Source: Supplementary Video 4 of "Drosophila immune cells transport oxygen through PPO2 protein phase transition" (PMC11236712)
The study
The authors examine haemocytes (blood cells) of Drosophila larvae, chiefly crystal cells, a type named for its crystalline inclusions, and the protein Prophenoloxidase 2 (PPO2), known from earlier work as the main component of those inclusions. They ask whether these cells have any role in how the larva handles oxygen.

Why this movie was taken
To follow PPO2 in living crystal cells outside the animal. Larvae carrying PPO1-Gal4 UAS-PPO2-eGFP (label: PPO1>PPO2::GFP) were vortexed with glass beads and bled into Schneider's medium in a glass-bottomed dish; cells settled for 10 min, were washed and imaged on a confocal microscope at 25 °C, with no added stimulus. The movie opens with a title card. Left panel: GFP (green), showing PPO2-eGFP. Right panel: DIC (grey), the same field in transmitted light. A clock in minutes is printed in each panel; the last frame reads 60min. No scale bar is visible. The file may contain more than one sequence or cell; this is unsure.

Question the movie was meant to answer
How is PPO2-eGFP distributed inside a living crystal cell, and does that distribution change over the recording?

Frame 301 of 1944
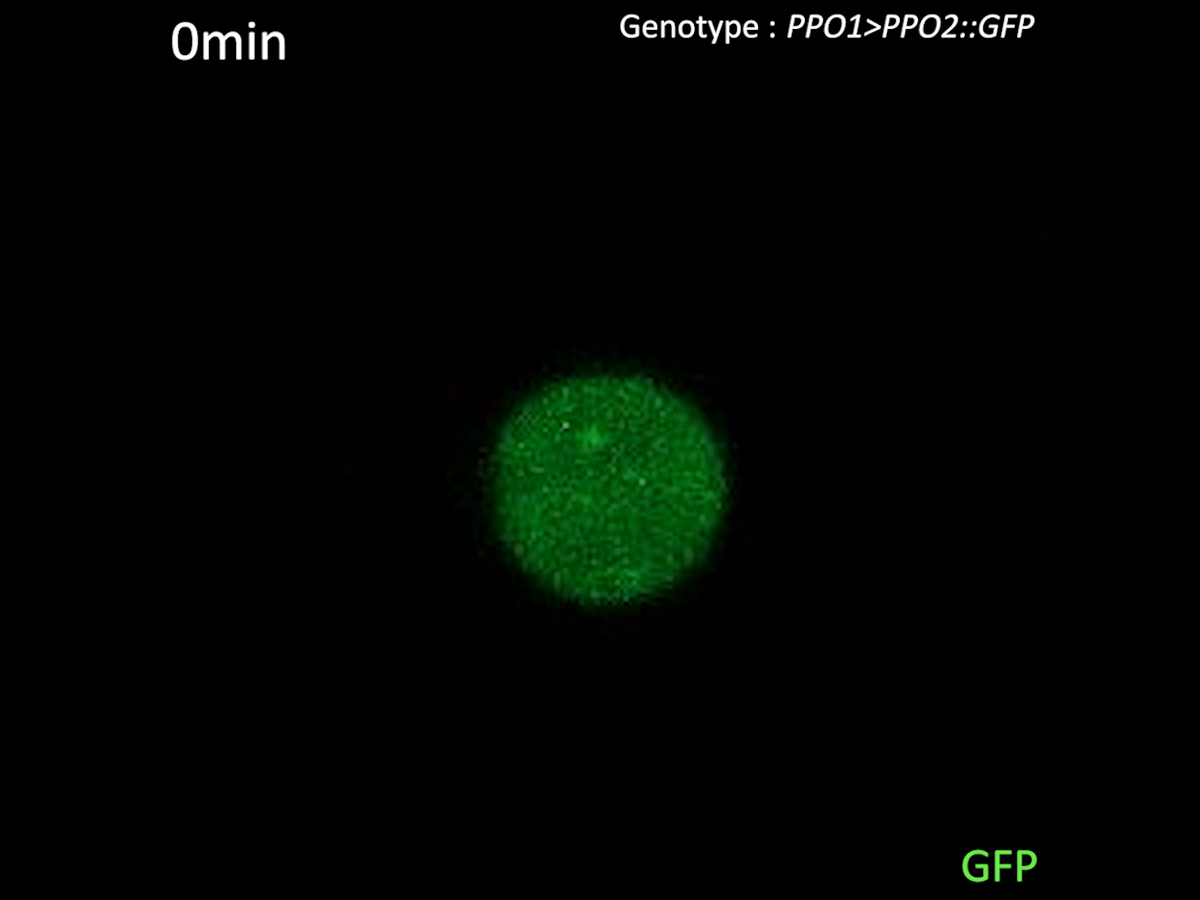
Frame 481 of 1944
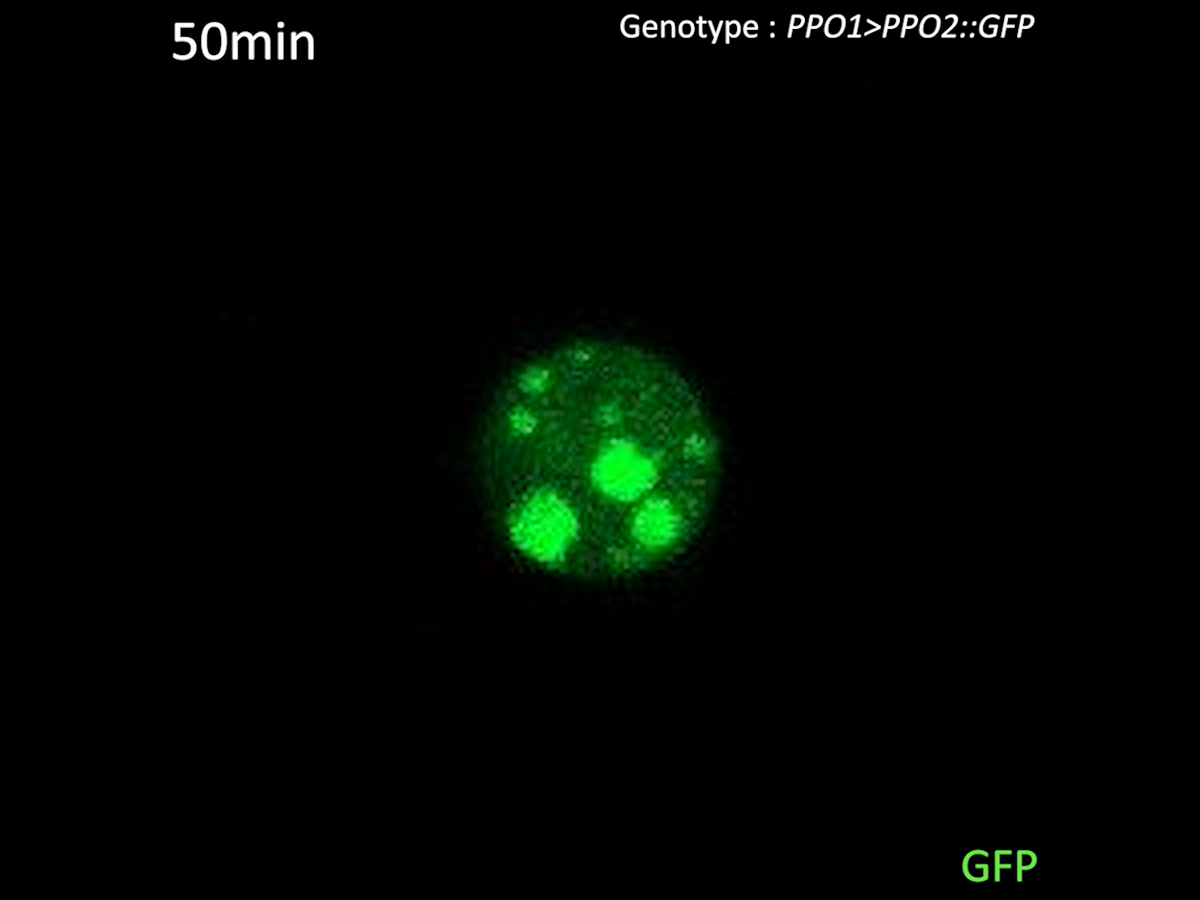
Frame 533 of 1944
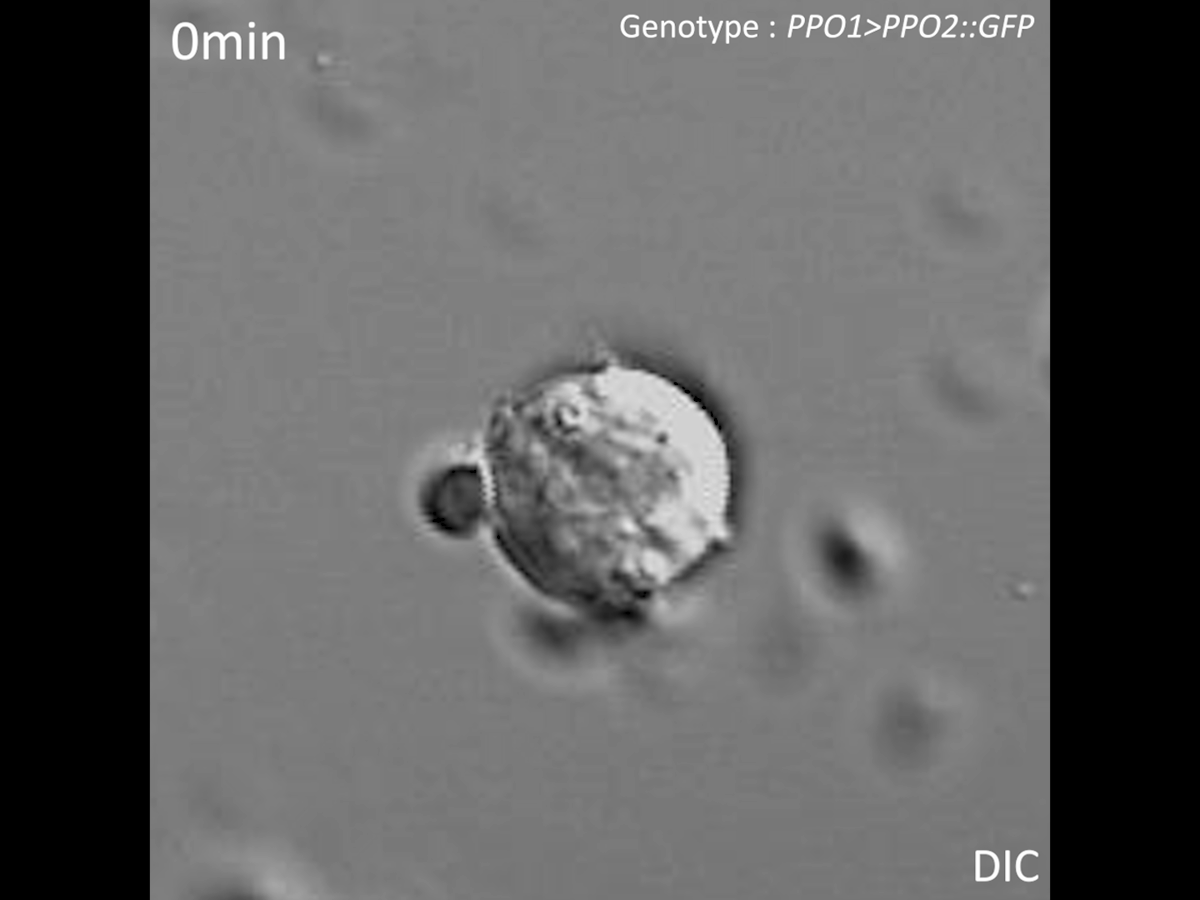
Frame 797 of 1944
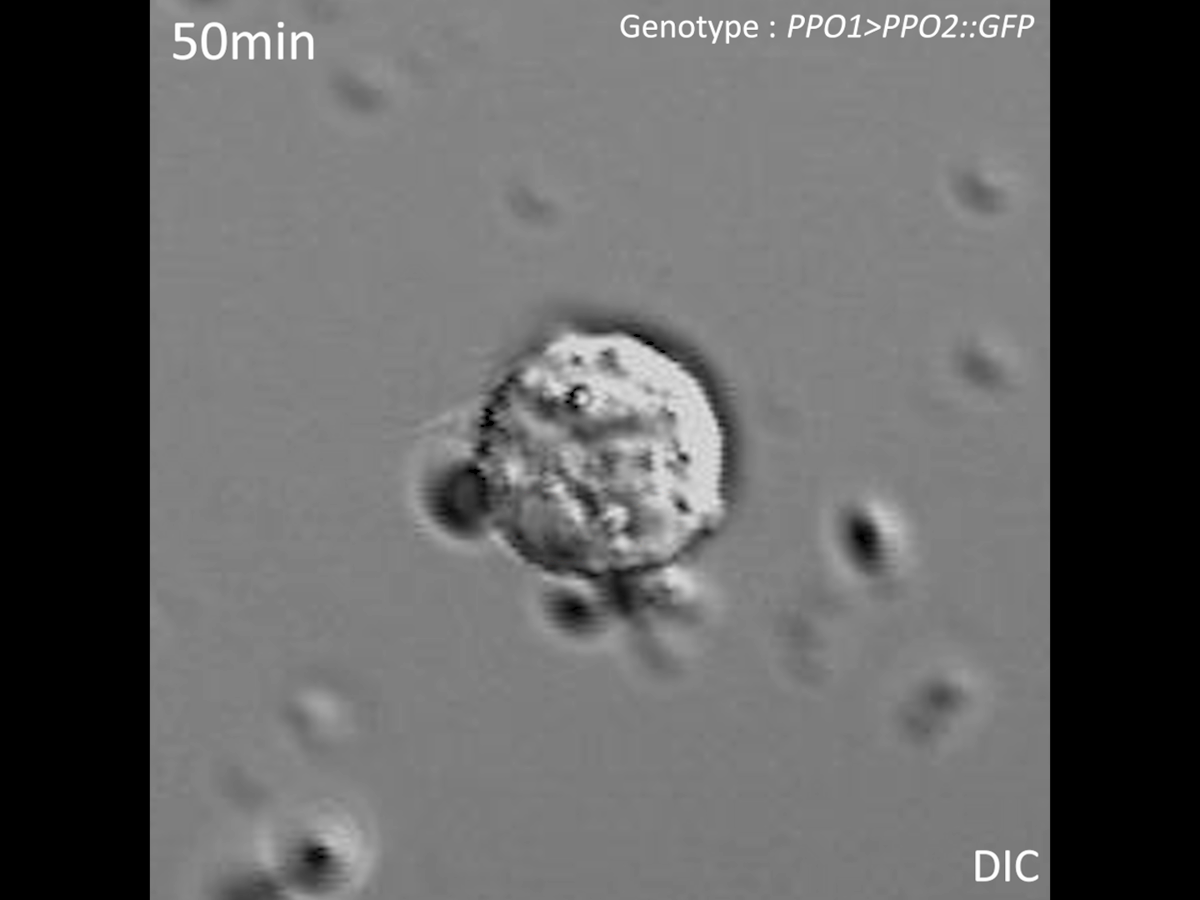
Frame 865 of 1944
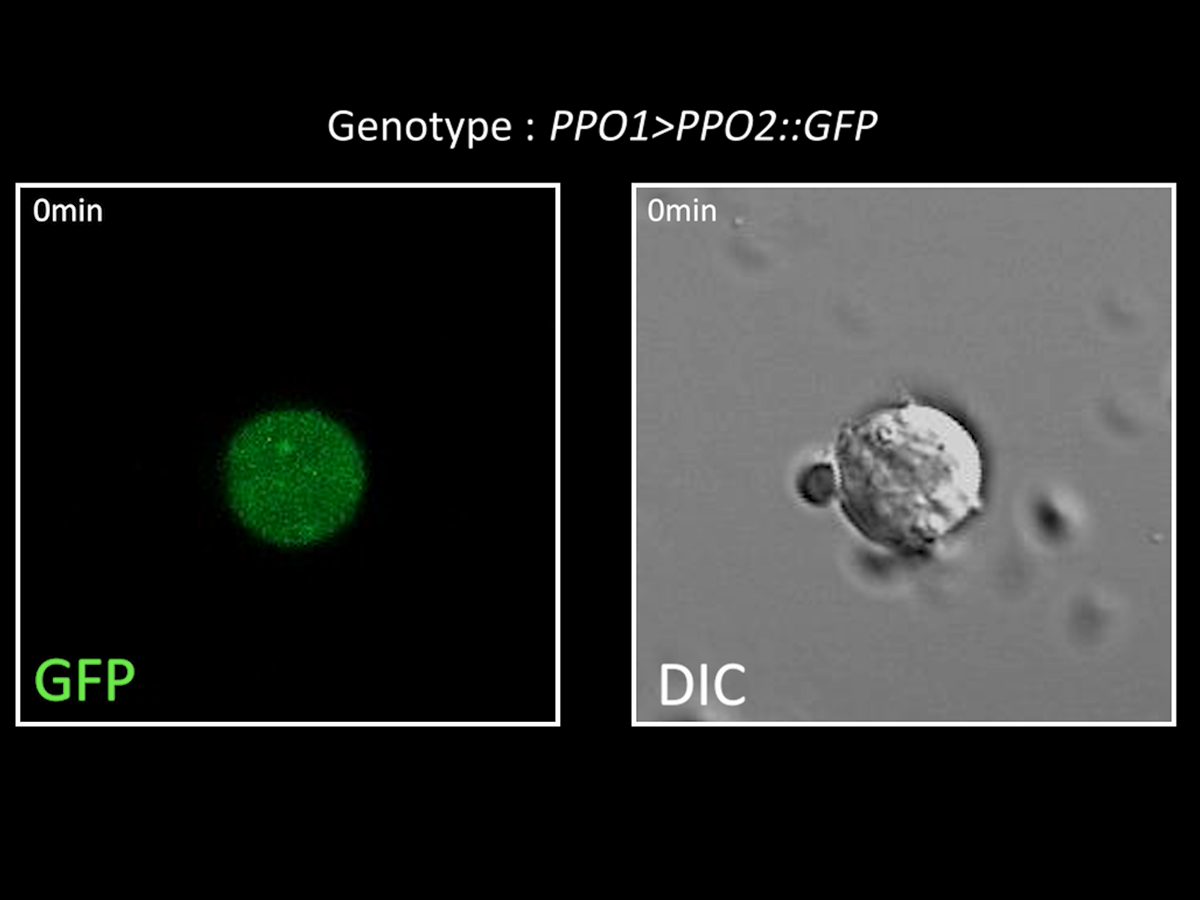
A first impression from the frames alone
Crystal cells of one genotype shift PPO2 in opposite directions with no added stimulus. Seen: one cell goes from nearly even PPO2-eGFP to several inclusions in 50 min; another goes from blocky masses to nearly even signal in 60 min. Background: same genotype and preparation, no stimulus. Inference: PPO2 may sit close to a solubility threshold, so small differences in cell pH, oxygen, volume or PPO2 level choose the direction, or cells may cycle. Only one cell per direction is shown and both were handled outside the animal.

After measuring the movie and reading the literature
Fly blood-cell protein crystals both grow and dissolve
In unstimulated fly blood cells kept in a dish, one filmed cell gathered its PPO2 protein into bright inclusions and another lost its crystals, and the source paper itself reports both changes.

Crystal cells are fly blood cells that hold PPO2 either as crystals or spread through the cytoplasm. The first reader noted two cells of one genotype going in opposite directions with nothing added. That is what the movie shows, in one cell each. In the assembling cell, bright regions hold no in-plane GFP until about 20 minutes, then 13% at 25 and 48% at 50 minutes. In the other they fall from 71% to 5% in an hour, leaving small bright remnants. Four thresholds agree, and the crystal blocks fade in transmitted light too.

The tests that the explanation needs could not be run. No pH, oxygen or copper signal accompanies these cells, direction is not counted across cells, and neither cell reverses. A sharp solubility threshold and cycling in a single cell are therefore inference.

The observation is the authors' own. They report spontaneous assembly 'even without any external stimulation' and 'the opposite scenario', plot both in Fig. 3b, state four repeats and propose dynamic equilibrium. In populations, anoxia, acid, carbonic anhydrase and copper manipulation change the crystal fraction, though hyperoxia does not, and hypoxia makes it fall and recover. As 68% of cells hold crystals in normoxia, finding both starting states is expected.

Several measurements complicate the pair. The dissolving cell bulges and enlarges: 15-18% by GFP outline, but only about 8-10% by its transmitted-light edge, which is unclear late on. The assembling cell stays within about 3%. Dissolution with rupture of crystal cells is known, so injury is a serious rival, yet this cell stayed closed and its crystals kept fading while its width was flat. In the assembly recording, GFP drops 43% at 15 minutes while the transmitted background brightens, and illumination is uneven at 25 minutes, just as inclusions become countable. They then grow in place for 25 minutes, so this is not a one-frame focus error, but an unrecorded disturbance cannot be excluded. In-plane GFP is not conserved in either cell, and cytosolic signal in the dissolving cell rises only briefly, so protein transfer cannot be balanced.

The other three movies are renderings without time. Mainly cytosolic PPO2-GFP cells were earlier called immature, so maturation is a rival for the assembling cell.

Verdict: real, one cell per direction, and already in the source paper. The size change is a caveat from one cell, worth checking with volume and viability markers.

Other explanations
1. Damage or pre-lysis swelling drives dissolution, assembly being separate (about 30%). For: bulge at 10-25 min and enlargement, 15-18% by GFP and about 8-10% by DIC; crystal dissolution with crystal-cell rupture is known; cells were vortexed and bled. Against: no rupture, closed outline with GFP inside to 60 min; width is flat or slightly lower at 25-40 min while crystals keep fading. No viability marker, so untested.
2. The assembling cell is an immature cell maturing (about 10%, can coexist). For: cytosolic PPO2::GFP has been described as immature crystal cells. Against: does not explain the other cell; untested.
3. Focus drift or acquisition change as whole cause (about 5%; likely contributes to intensities). For: 15-25 min glitch and non-conserved signal. Against: stable diameter and steady growth at fixed places for 25 min afterwards; loss of blocks in DIC in the other cell.
4. Bleaching as whole cause (under 2%): cannot raise inclusion brightness or remove DIC structure; may add to the 39% fall.
5. Dish conditions or light set one direction for every cell in a dish: not testable, the two cells are in different fields with one crystal cell followed in each.

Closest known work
Nearest: PMC11236712 (opened), the source: same cells, same claim, so nothing of the main observation is left as new; left over are only the size change and the acquisition glitch. PMC6646922 (opened, passages): PPO2::GFP in live ex vivo crystal cells, crystalline or mostly cytosolic, the latter called immature; no conversion in the passages read. PMC4006879 (opened, passages): PPO2 makes up the crystals; massive release involves rupture plus crystal dissolution; no live reversible change in the passages read. PMC11464366 (opened): terminology correction only.

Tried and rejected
Bleaching or display scaling as sole cause: rejected. Enlargement as only a GFP-threshold effect: not fully rejected; it holds at three GFP thresholds (237 to 269, 227 to 261, 222 to 255 px) but is about half as large in DIC, so my earlier 1.6x volume estimate is withdrawn; if spherical, DIC gives roughly 1.3x. Two first attempts at the DIC edge failed with script errors. Mass balance between pools: not possible. Videos 1-3 as replicates: no time axis. Literature searches found no independent live account.

